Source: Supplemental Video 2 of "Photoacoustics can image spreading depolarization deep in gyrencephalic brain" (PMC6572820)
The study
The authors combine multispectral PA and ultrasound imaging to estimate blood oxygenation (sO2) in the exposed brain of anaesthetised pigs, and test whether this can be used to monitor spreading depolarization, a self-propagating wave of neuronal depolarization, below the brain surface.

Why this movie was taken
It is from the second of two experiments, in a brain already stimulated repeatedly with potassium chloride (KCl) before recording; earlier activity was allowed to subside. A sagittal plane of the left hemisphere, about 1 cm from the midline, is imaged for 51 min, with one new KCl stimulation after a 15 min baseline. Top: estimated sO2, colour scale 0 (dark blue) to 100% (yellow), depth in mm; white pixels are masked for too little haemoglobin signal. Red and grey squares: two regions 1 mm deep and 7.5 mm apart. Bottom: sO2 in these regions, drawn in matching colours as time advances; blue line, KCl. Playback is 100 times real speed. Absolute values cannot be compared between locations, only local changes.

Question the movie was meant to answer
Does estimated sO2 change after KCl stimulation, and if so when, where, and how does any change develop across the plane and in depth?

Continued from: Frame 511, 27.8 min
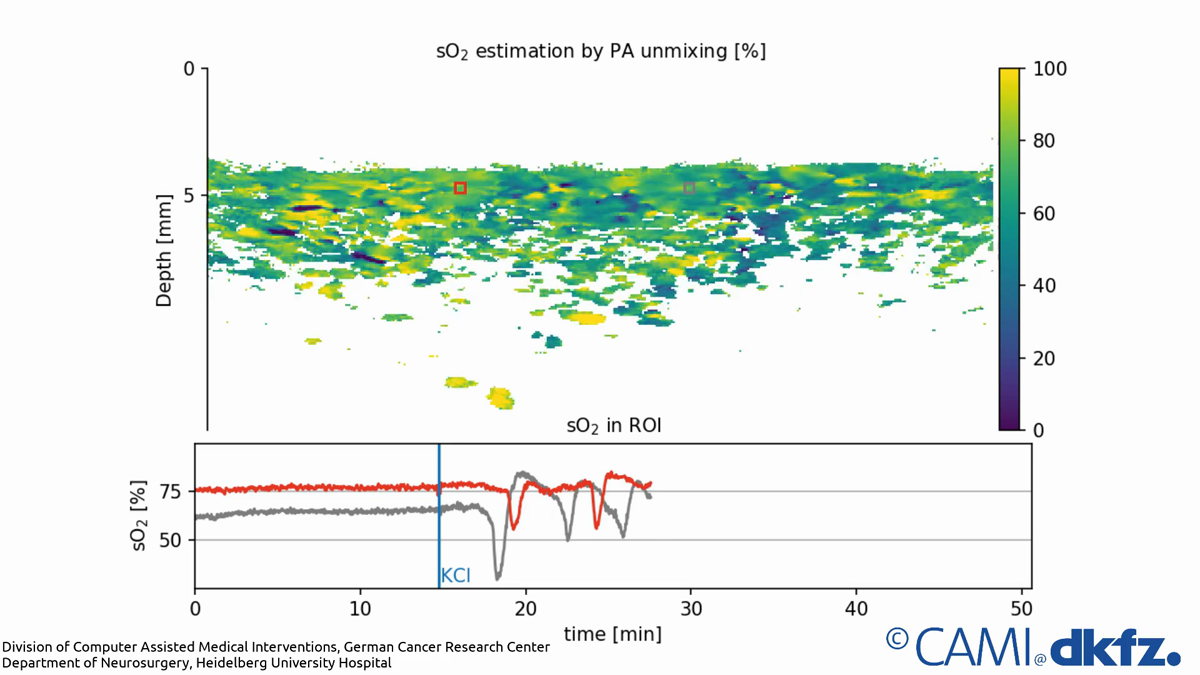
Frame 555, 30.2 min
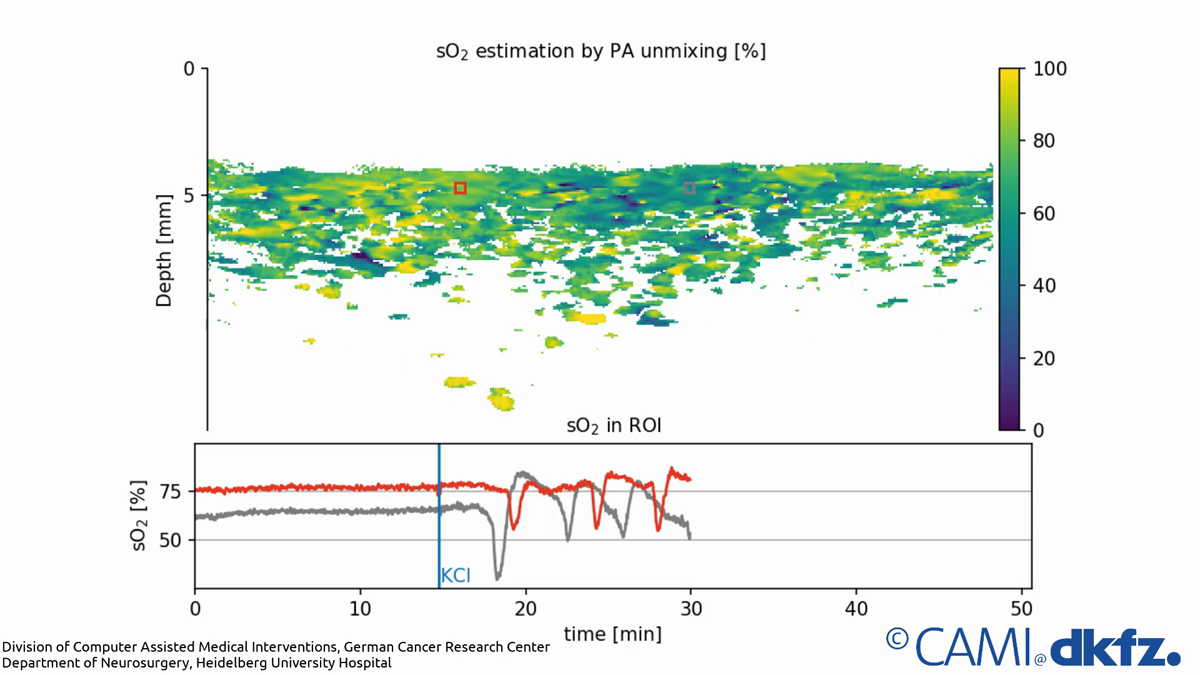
The third spreading depolarization probably completes its crossing: sO2 at the higher-reading site falls from about 78% to 55% near 28.0 min. Low sO2 then appears in shallow cortex beyond it, so the front did not fade between the sites. The delay is now about 2.1 min, or 3.5 mm/min, after 7.5 and 4-4.5. Beyond the site the front still makes about 5 mm/min, so most of the extra delay arises between the sites, from partly refractory tissue or a longer path.

This site rebounds within a minute to about 87%, its highest overshoot yet. Blood content there does not rise in a parallel total-haemoglobin recording, so dilation is not the obvious cause. The patch about 3.5 mm down brightens as the shallow deficit passes over it and darkens again afterwards, the mirror image of the blood above, which again favours optical bias on a poorly oxygenated vessel over a deeper wave.

On the source side of the lower-reading site, the fourth front runs outward between about 27.4 and 28.7 min, and cortex there reoxygenates behind it. The lower-reading site itself sinks to about 60%, pauses, then drops to 50%. The fourth wave is therefore probably reaching it now, although no rebound confirms it yet.

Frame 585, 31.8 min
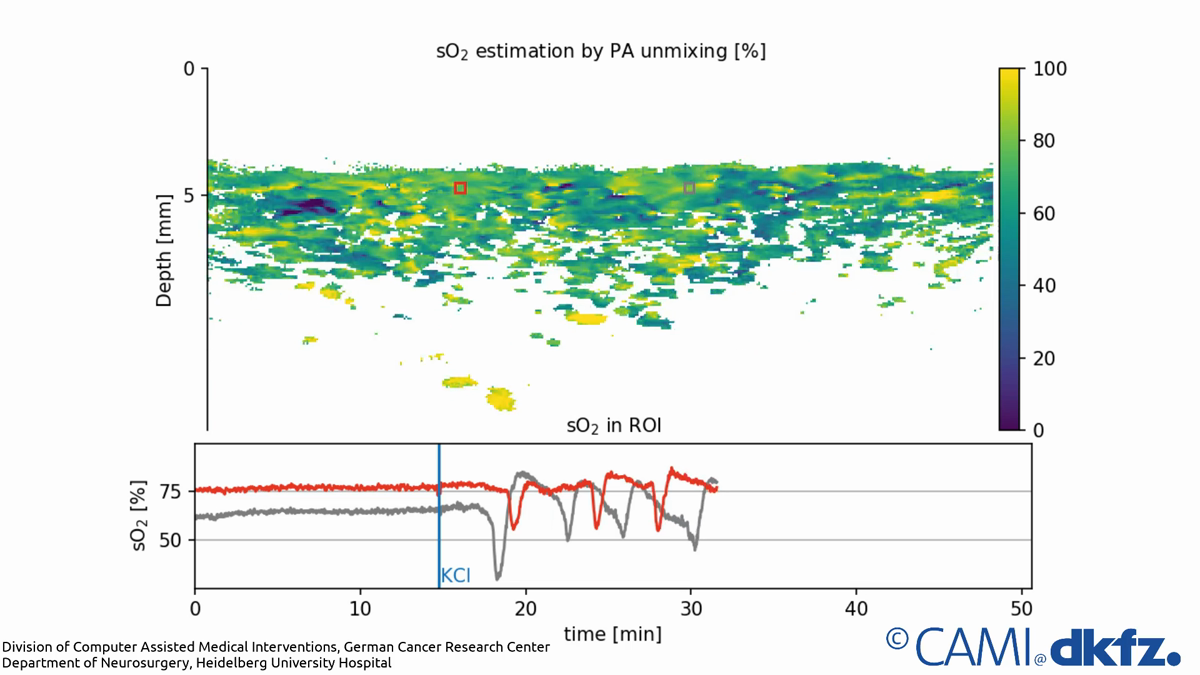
The cortex at the lower-reading site repays another oxygen deficit, supplying the rebound that was missing and strengthening the fourth-front reading. Its sO2 bottoms near 45% around 30.3 min and climbs to about 80% within roughly a minute. This trough is slightly deeper than the previous two, perhaps because it began from an already declining level. Troughs now recur every 3.3–4.4 min, and each follows an outward passage on the far side of the site by 1.3 min at first and about 2.5 min since. That fixed order fits a source close by that re-ignites each time it regains excitability, or a wave circling around it; the source itself is not seen.

Well-oxygenated blood spreads from this site toward the other, while low values remain in shallow cortex between them. The higher-reading site only drifts from about 81% to 76%; at the last front's speed, its dip would not be due until about 32.4 min.

About 5 mm beyond that site, a deoxygenated patch forms about 1.5 mm down and persists, having been well oxygenated just after the third wave. A front would pass faster, so slow local reperfusion is the simpler explanation.

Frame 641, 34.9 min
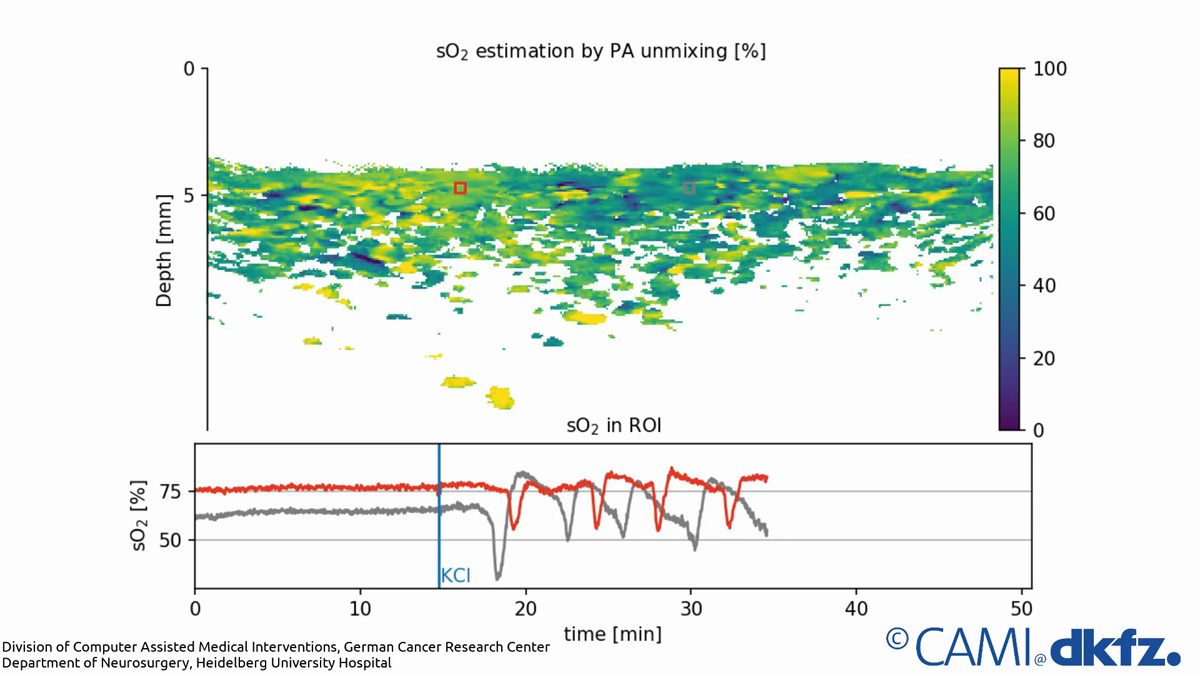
The fourth spreading depolarization probably completes its crossing: the higher-reading site dips to about 56% near 32.3 min, almost when predicted, after a strongly deoxygenated patch gathers in shallow cortex just ahead of it. The delay from the other site is again about 2 min, or 3.5-4 mm/min, so the slowing seen earlier has levelled off. The tissue may have settled into a steady, partly refractory rhythm.

This site recovers to about 82% within a minute and holds there, again without a rise in blood content in a parallel total-haemoglobin recording. Beyond it, low sO2 spreads through shallow cortex. The patch about 3.5 mm down lightens slightly as this passes and deepens once the blood above is reoxygenated, strongest around 34.4 min. This third mirror-image repetition favours a biased estimate from a poorly oxygenated vein.

On the far side of the lower-reading site, a fifth front runs outward between about 32.6 and 34 min at roughly 4 mm/min, and well-oxygenated blood follows it. The site itself slides from 80% to about 53%, below baseline and without a turn yet. By the earlier order the fifth wave should reach it soon, but this gradual fall could also include hypoperfusion between waves.

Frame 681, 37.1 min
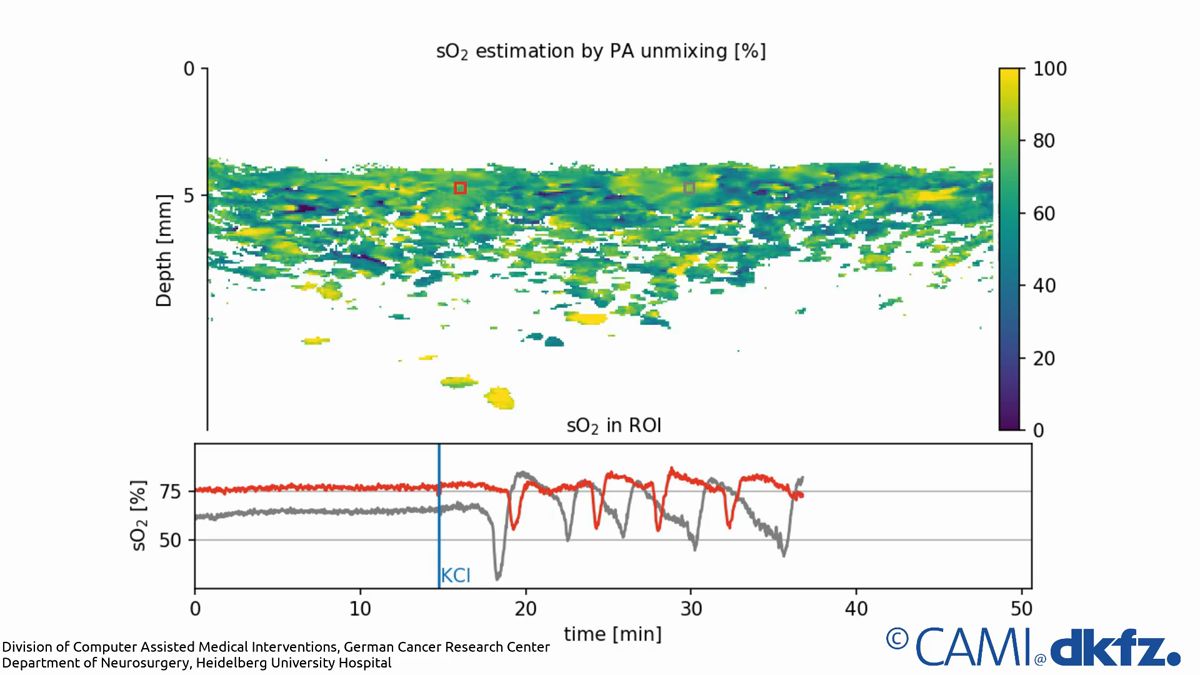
The cortex at the lower-reading site has probably met a fifth spreading depolarization. Its sO2 keeps sliding from about 53% to 42% near 35.7 min, then rebounds to about 80% within a minute. The rebound shows that flow there can still overtake demand, probably through arteriolar dilation, and well-oxygenated blood extends from the site toward the other one.

The long slide and abrupt recovery suggest two processes: gradual loss of hyperaemia, perhaps passing into hypoperfusion, with the wave's own deficit added at the end. Troughs here have deepened over the last three fronts (about 52, 45 and 42%), and this one came 5.4 min after the last, beyond the earlier 3.5–4.5 min rhythm. Excitability or the source may be recovering more slowly.

The higher-reading site declines from about 82% to 73%, slightly below baseline, without a sharp dip. Low sO2 persists in shallow cortex between the sites, so the front may still be on its way; at the last speed it is due near 37.7 min. Cortex on the source side is again poorly oxygenated.

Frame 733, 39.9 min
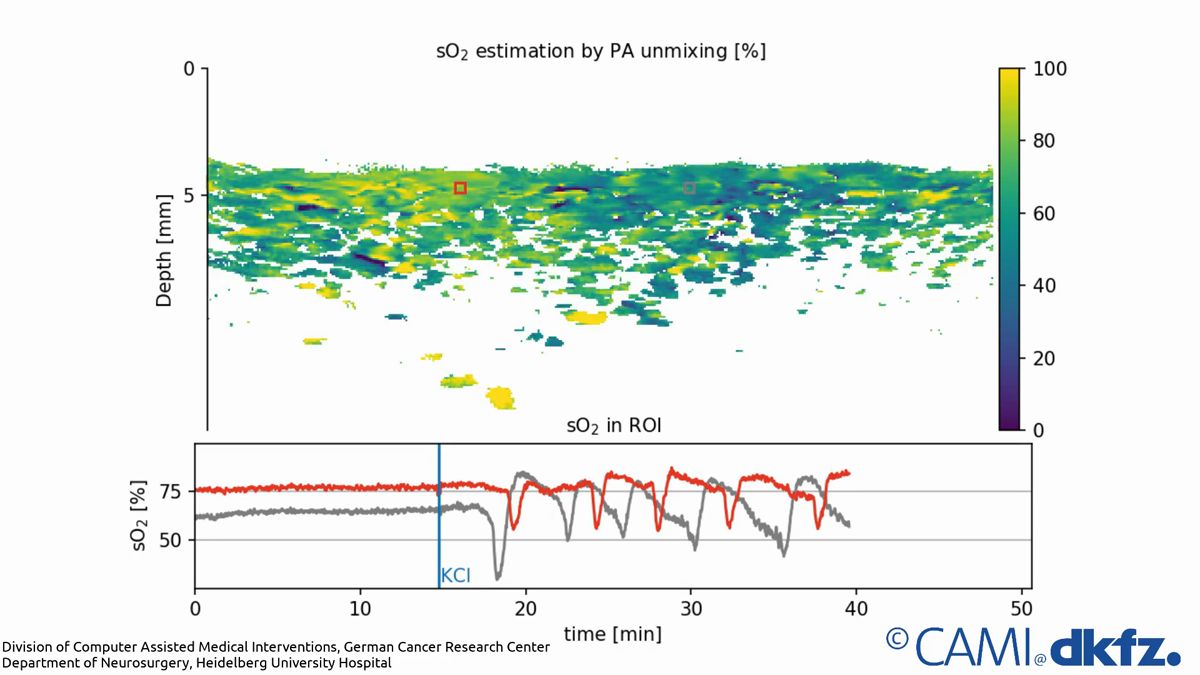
The fifth spreading depolarization probably completes its crossing: a strongly deoxygenated patch gathers in shallow cortex just ahead of the higher-reading site, whose sO2 then falls from about 73% to 56% near 37.7 min, as predicted. The delay is again about 2 min (3.5–4 mm/min). Speed and trough depth have held steady across recent waves, although the interval lengthened to 5.4 min, which suggests slower re-ignition rather than failing conduction.

Supply near this site again outruns demand: sO2 rebounds to about 84% and well-oxygenated blood fills shallow cortex beyond it once a brief deficit there clears. A parallel total-haemoglobin recording shows blood content falling during this rebound, so arteriolar dilation is not what it shows. The patch 3.5 mm down brightens under the brief shallow deficit and is darkest afterwards, which again fits a poorly oxygenated vein seen through changing blood.

The lower-reading site slides from about 80% to 57%, below baseline, with low sO2 around it. Cortex on its far side stays poorly oxygenated, but no new front is seen running outward there, as one did before each earlier fall. Hypoperfusion between waves could therefore explain the slide better than an approaching sixth front.

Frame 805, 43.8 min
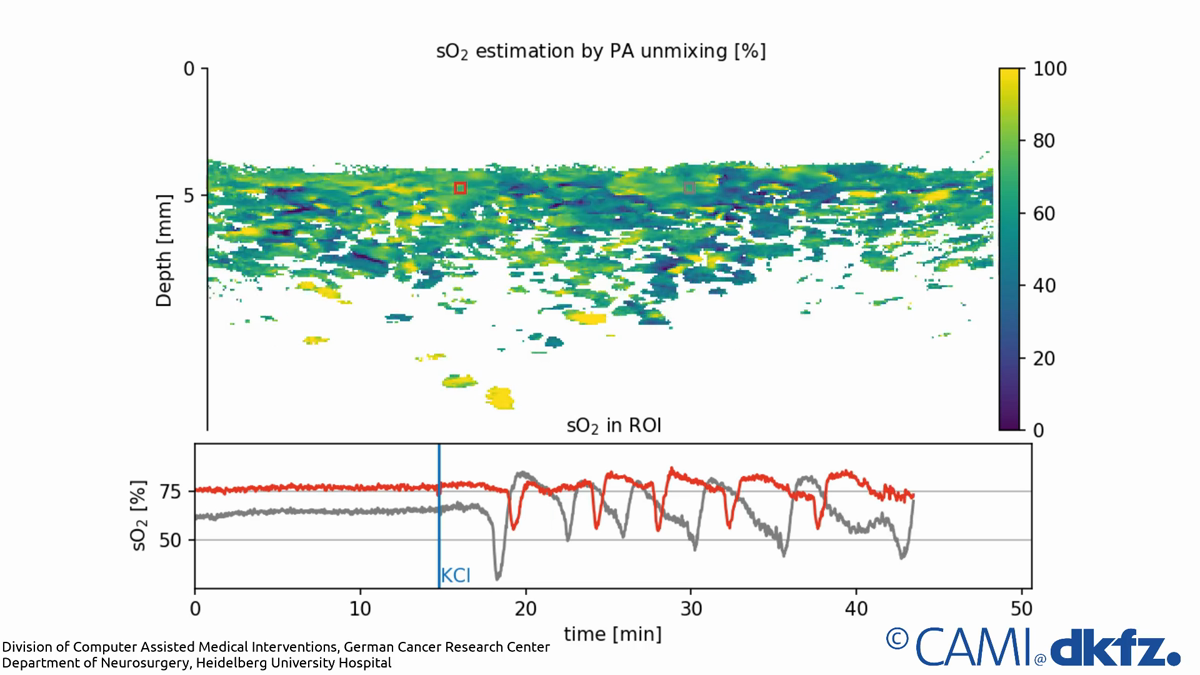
The cortex at the lower-reading site has probably met a sixth spreading depolarization, and this time the wave separates from the slow decline before it. Its sO2 sinks to about 53%, recovers to nearly 60% around 42 min, then plunges to about 41% near 42.8 min and rebounds to about 70%. The slow sag is therefore probably hypoperfusion, with the wave's sudden repumping cost added on top.

The route has changed. No outward front ran ahead on the far side. Instead shallow cortex about 1 mm toward the higher-reading site reaches its minimum first, near 42.3 min, then the lower-reading site, with the cortex beyond it falling at almost the same time. The wave thus enters this part of the plane between the sites, perhaps from outside the plane, and spreads both ways.

This trough comes about 7 min after the last, following 5.4 min, so re-ignition keeps slowing, perhaps as potassium clears or tissue recovers excitability more slowly. Trough depth barely changes.

The higher-reading site drifts from about 84% to 72%, without a sharp dip. Low sO2 lies between the sites, so the front may be en route; at the previous 2 min delay it is due near 44.8 min, or earlier by this shorter route. Beyond that site, the patch 3.5 mm down stays low, favouring poorly oxygenated venous blood.

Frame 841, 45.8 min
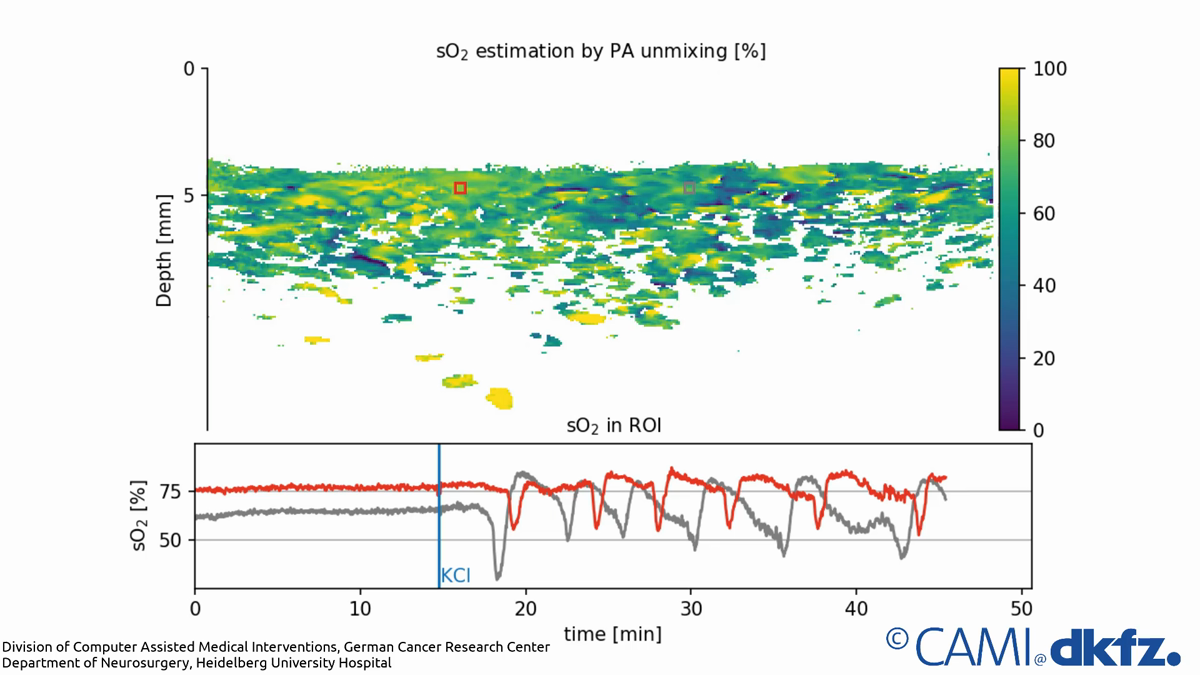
The sixth spreading depolarization probably completes its crossing, and sooner than I predicted. A strongly deoxygenated patch gathers in shallow cortex just ahead of the higher-reading site, whose sO2 falls from about 73% to 53% near 43.8 min on the trace's clock. That is only about 1 min after the other site's trough. The wave entered between the sites this time, so 7.5 mm/min would overstate its speed: beyond the higher-reading site it travels at about 5 mm/min, like the waves before it and slower than the first. A shortened path therefore explains much of the early arrival, although faster conduction between the sites after the 7 min pause is not excluded.

Low sO2 then appears beyond that site and clears, while the site rebounds to about 83%, without a rise in blood content in a parallel total-haemoglobin recording. The patch 3.5 mm down lightens during this shallow deficit and darkens afterwards, the same mirror image of the blood above it.

The lower-reading site peaks near 81%, then slides to about 70%. On its far side, deeper low patches appear near 45 min, possibly a late outward passage of the same wave.

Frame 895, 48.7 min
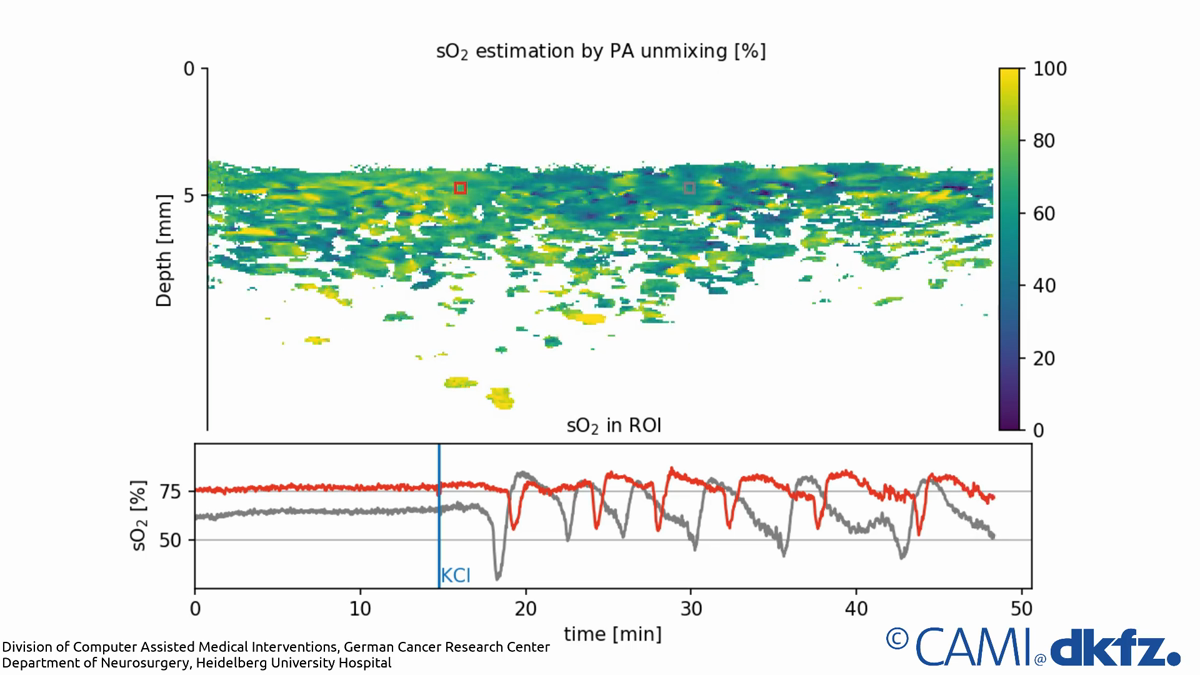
The cortex loses the excess oxygen left by the sixth wave and sinks below its resting balance, and a seventh front may be starting as this interval ends. The lower-reading site slides from about 70% to 52%, steeply at first, then slowly, then faster again after 48 min on the trace's clock, while low sO2 fills the shallow cortex on its side toward the other site, where the sixth wave also showed first. The higher-reading site follows from about 82% to 71%, some 6 points below baseline, without a sharp plunge. The slow part fits the prolonged fall in blood volume that follows spreading depolarization in rat cortex [PMC9714680].

On the source side of the lower-reading site, scattered low patches give way to well-oxygenated shallow blood near 47 min, which then fades. This could be recovery behind a late outward passage of the sixth wave, but uneven reperfusion explains it equally well.

The patch about 3.5 mm down, beyond the higher-reading site, brightens from about 47.7 min as the shallow blood above it loses oxygen. It keeps moving opposite to its overlying tissue, so its clearing is not evidence of a deep deficit ending.

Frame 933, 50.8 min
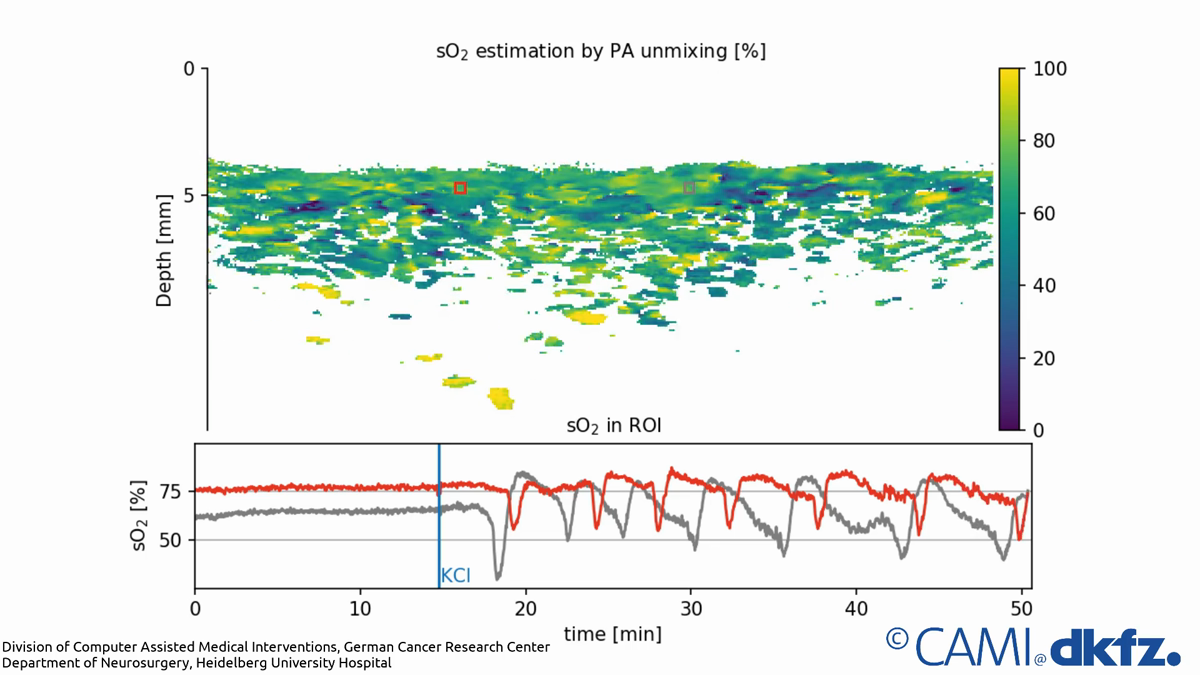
A seventh spreading depolarization probably crosses the cortex, and the slow sag was leading into it. On the trace's clock, sO2 at the lower-reading site bottoms near 40% at about 48.9 min. As in the sixth wave, shallow cortex about 1 mm toward the other site reaches its minimum first, near 48.4 min, so the wave again enters between the sites. A strongly deoxygenated patch then gathers just ahead of the higher-reading site, which falls from about 70% to 50% near 49.8 min. This is that site's lowest trough, but it starts from a lower level, so the wave's own cost probably has not grown.

The delay is again about 1 min after a pause of about 6 min. The two latest waves share both a long pause and a shifted entry, so a shorter path explains their short delay at least as well as recovery from refractoriness. Re-ignition is no longer steadily slowing.

Supply recovers to about 73–75% at both sites, with well-oxygenated blood between them and low sO2 now beyond the second. One KCl stimulus is thus followed by seven probable waves, and the cortex has not returned to rest as recording nears its end.

